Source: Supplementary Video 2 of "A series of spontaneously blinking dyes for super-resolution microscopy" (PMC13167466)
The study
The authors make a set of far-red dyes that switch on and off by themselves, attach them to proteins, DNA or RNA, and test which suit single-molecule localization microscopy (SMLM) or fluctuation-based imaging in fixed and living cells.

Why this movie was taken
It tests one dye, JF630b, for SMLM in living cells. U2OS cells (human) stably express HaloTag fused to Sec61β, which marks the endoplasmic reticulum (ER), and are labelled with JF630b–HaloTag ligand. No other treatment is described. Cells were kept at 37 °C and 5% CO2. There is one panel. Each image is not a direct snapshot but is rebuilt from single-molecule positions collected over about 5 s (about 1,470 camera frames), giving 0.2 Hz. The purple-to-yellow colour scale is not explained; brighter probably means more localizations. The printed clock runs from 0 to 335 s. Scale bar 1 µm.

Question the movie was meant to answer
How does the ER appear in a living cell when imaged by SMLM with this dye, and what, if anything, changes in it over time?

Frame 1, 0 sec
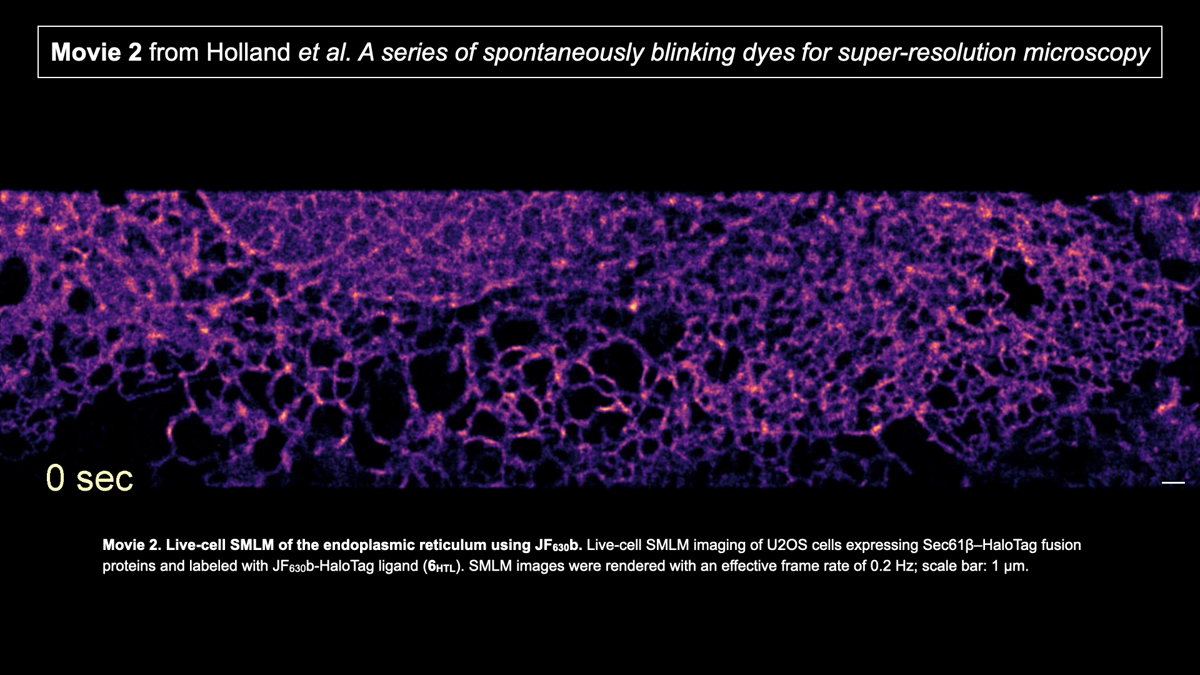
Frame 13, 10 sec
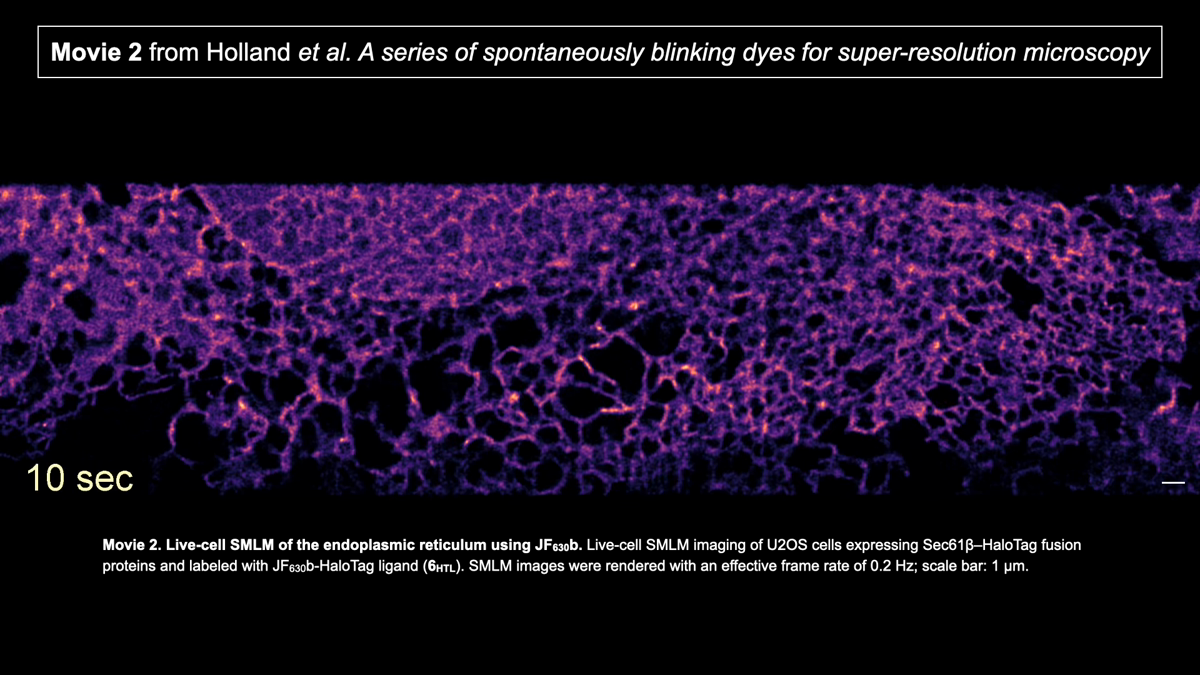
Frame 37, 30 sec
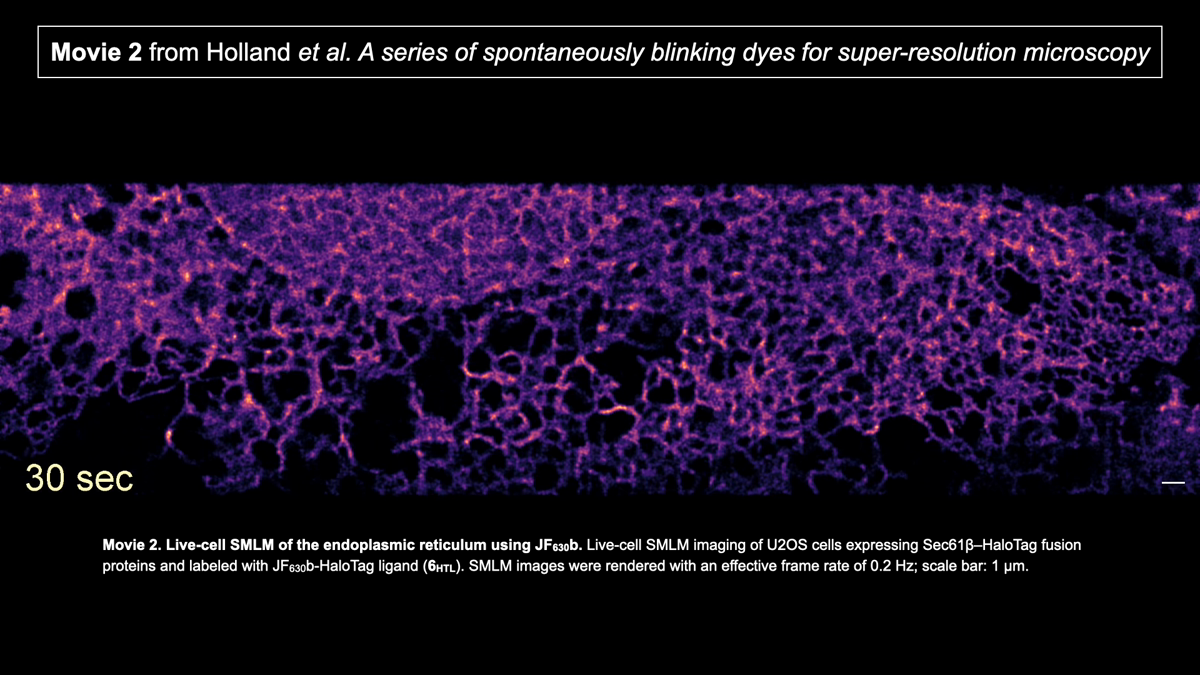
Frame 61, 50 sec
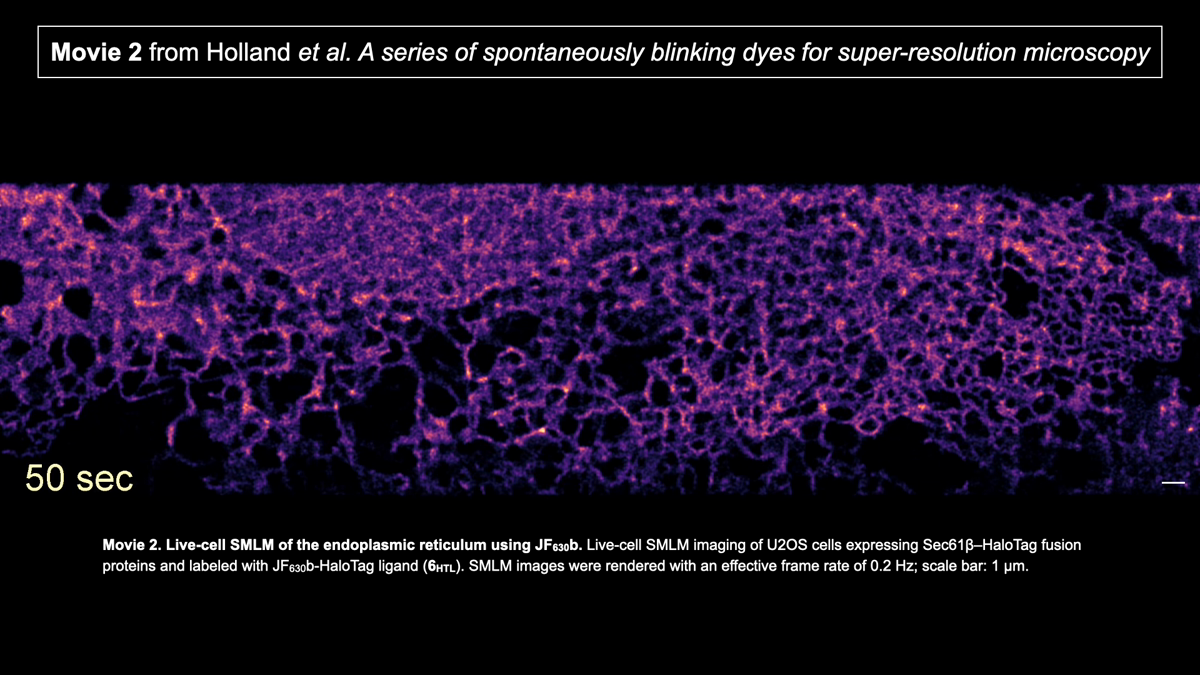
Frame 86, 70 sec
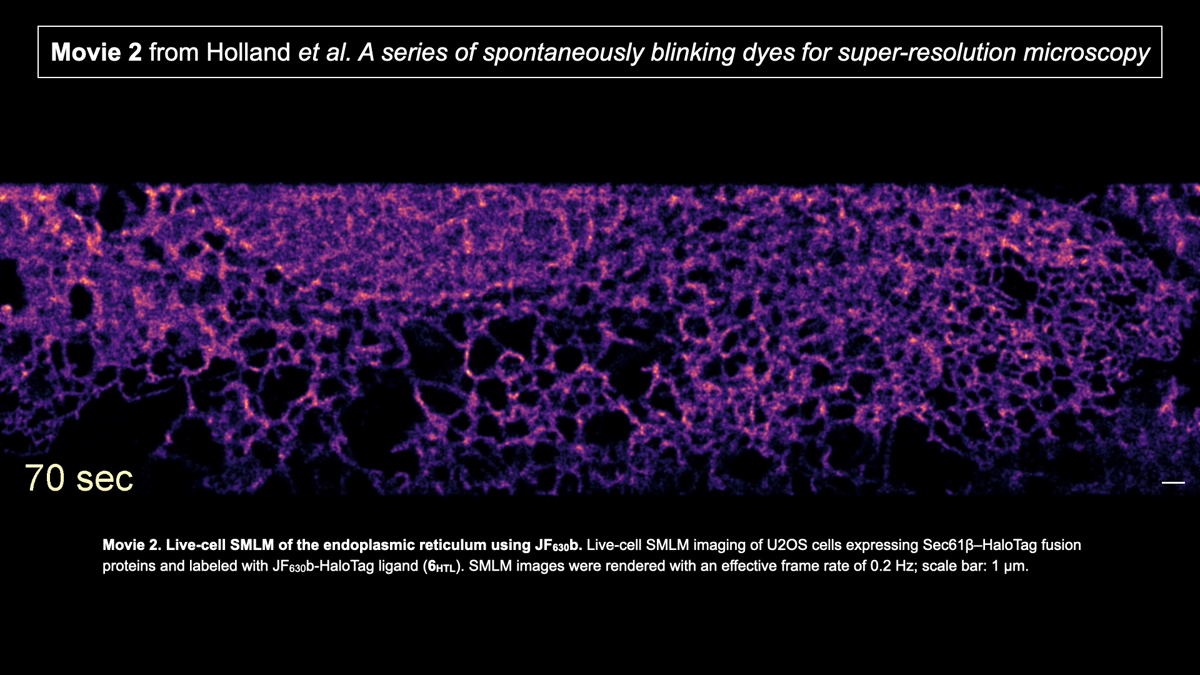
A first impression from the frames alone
A tubule with a free-looking end lasts the whole movie without clearly fusing or retracting. Seen: the hooked tubule (about 2 µm long in the notes) and the small Y-shaped junction beside it keep almost the same place and shape from 15 s to 335 s, while walls less than a few micrometres away come and go. Its end often stops just short of the neighbouring junction. Established: free ER tips usually extend and then fuse or retract within seconds to tens of seconds. A tip stable for over five minutes would therefore need support, or the gap may hide a link too thin or sparsely labelled to be seen. Either would be informative: a stabilized free end, or a stretch of tubule with little Sec61β.

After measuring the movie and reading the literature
A short ER stub looks open-ended for minutes
In one living cell, a hooked ER tubule thought to have a loose end turns out to be faintly and on and off linked to its neighbour, while one short side branch beside it keeps an apparently unjoined tip in nearly the same place for 5.5 minutes; what holds that tip, and whether it is joined out of view, was not tested.

What is missing comes first. No luminal marker, depth information, microtubule label or raw localizations are available, so neither a closed tip nor an anchor can be proved. This is one cell, and no other movie shows ER.

The ER network constantly remakes itself: in COS-7 cells tracked new tips either fuse or retract, with a stopping rate of 0.25 per second. Free ends are described as rarely seen and proposed to be unstable. An end lasting five minutes would need an explanation.

The first reader picked a hooked tubule at the edge of an ER-free area. Its stability is real: 68 distinct images, a patch correlation of 0.69 at 120 s against a median of 0.34, and about 0.16 µm of drift.

Its free end is doubtful. Summing the images, as the reader proposed, reveals a faint curved link to the next wall: 9 colour units at its weakest, against 22 in the shaft and 0.2 in empty space. A simulated free tip with measured blur and jitter would leave 1-3% of shaft signal in such a gap; about 15% is seen. Yet the link passes half the shaft signal in only 2 of 17 windows and nearly vanishes in some. It is either thin or poorly labelled, or contact comes and goes. This partly meets the reader's own refutation test.

A better candidate lies beside it. The right arm of the Y junction, about 1 µm long, ends at nearly the same place throughout (s.d. 0.13 µm). The link to the wall passes half the arm signal in 0 of 68 images, downward in 1 and upward in 4; over 335 s the three are 3.8, 3.8 and 7.3 against 30. The gap is not empty: it beats background in 9 of 17 windows. That signal is, however, within what a free tip's blur predicts.

A survey of 701 endpoints ranked this tip longest (330 s), then the hook (295 s) and a tubule that grew into empty space and stayed 255 s. With five other settings a track from this region was longest in three, but shorter in the other two, so the ranking is only suggestive.

Anchoring to a motor, microtubule end or other membrane would agree with earlier proposals but is inferred. Docking below the roughly 175-nm resolution or a turn out of focus remains possible. The paper uses the movie only to report resolution.

Next: 3D two-colour imaging of a luminal marker and microtubules, aimed at the Y arm.

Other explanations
1. Y arm docked on or joined to a neighbour below resolution (about 25%). For: half-max gap 0.2-0.4 µm against the paper's Fourier-ring resolution of about 165-185 nm for this movie; upward approach at 300-320 s and in 4 of 68 images. Against: rightward gap signal fits blur alone.

2. The tip leaves the focal plane and joins above or below (about 20%). For: a single 2D plane, no z information. Against: hook, arm and wall stay in focus together for 335 s. Not excluded.

3. Fixed-pattern or rendering artefact, because both ends stop near x=172 (under 5%). Against: no persistent dark column there in other rows, and tip and wall both shift with time.

4. Sparse sampling breaks a normal tubule: part of the hook explanation. Against for the Y arm: the 335-s sum still leaves the gap while the arm stays continuous at about 30.

5. Frozen frames or bleaching: excluded.

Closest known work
Nearest, PMC5021524 (opened passages): free ER ends are rarely seen in mammalian cells, essentially all ends sit in three-way junctions or on motors or microtubule tips, and free ends are proposed to be unstable. Same: a lasting end is expected to be anchored. Left as new: a measured duration (at least 335 s) for one apparently free end in one untreated cell.

PMC11494354 (opened): COS-7 new-tubule tips grow at 1.09 µm/s, catastrophe rate 0.25 per s, then fuse or retract; models pinning of junctions to static structures. Same: pinning would explain the stable patch. Differs: it follows new tubules, and the passages read report no long-lived tips.

PMC6395764 (opened passages): plant ER graphs with free ends and persistent nodes, mostly seconds.

PMC6742417 (opened passages): Sec61β is periodic along tubules, relevant to a weakly labelled stretch.

PMC7090928 (opened passages): microtubule tips pull and hold membrane tubes, mainly in reconstitution.

PMC8355327 (opened passages) and PMC8472773 (review): organelle and microtubule links to the ER, stable junctions on microtubules; no minutes-long free tip found.

PMC5705721 and PMC6314542: abstracts only.

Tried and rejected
Fixed-path gap test alone: mixes drift with breaks and flags 25 of 68 Y-gap images, so strongest-path tests with shaft and empty-area controls were added, then a simulated free tip. "Above background" as sole criterion: dropped, since it is met by both gaps. Dark column at x about 173: not supported. Right-hand track at x1167: a patch margin. Hidden upward link of the Y arm: tested, weak (7 against 30; 4 of 68 images above half) and not fully excluded. Ranking the Y tip as longest-lived at every setting: not robust. Nine literature searches found no measured minutes-long free tip; open papers' titles and abstracts only.

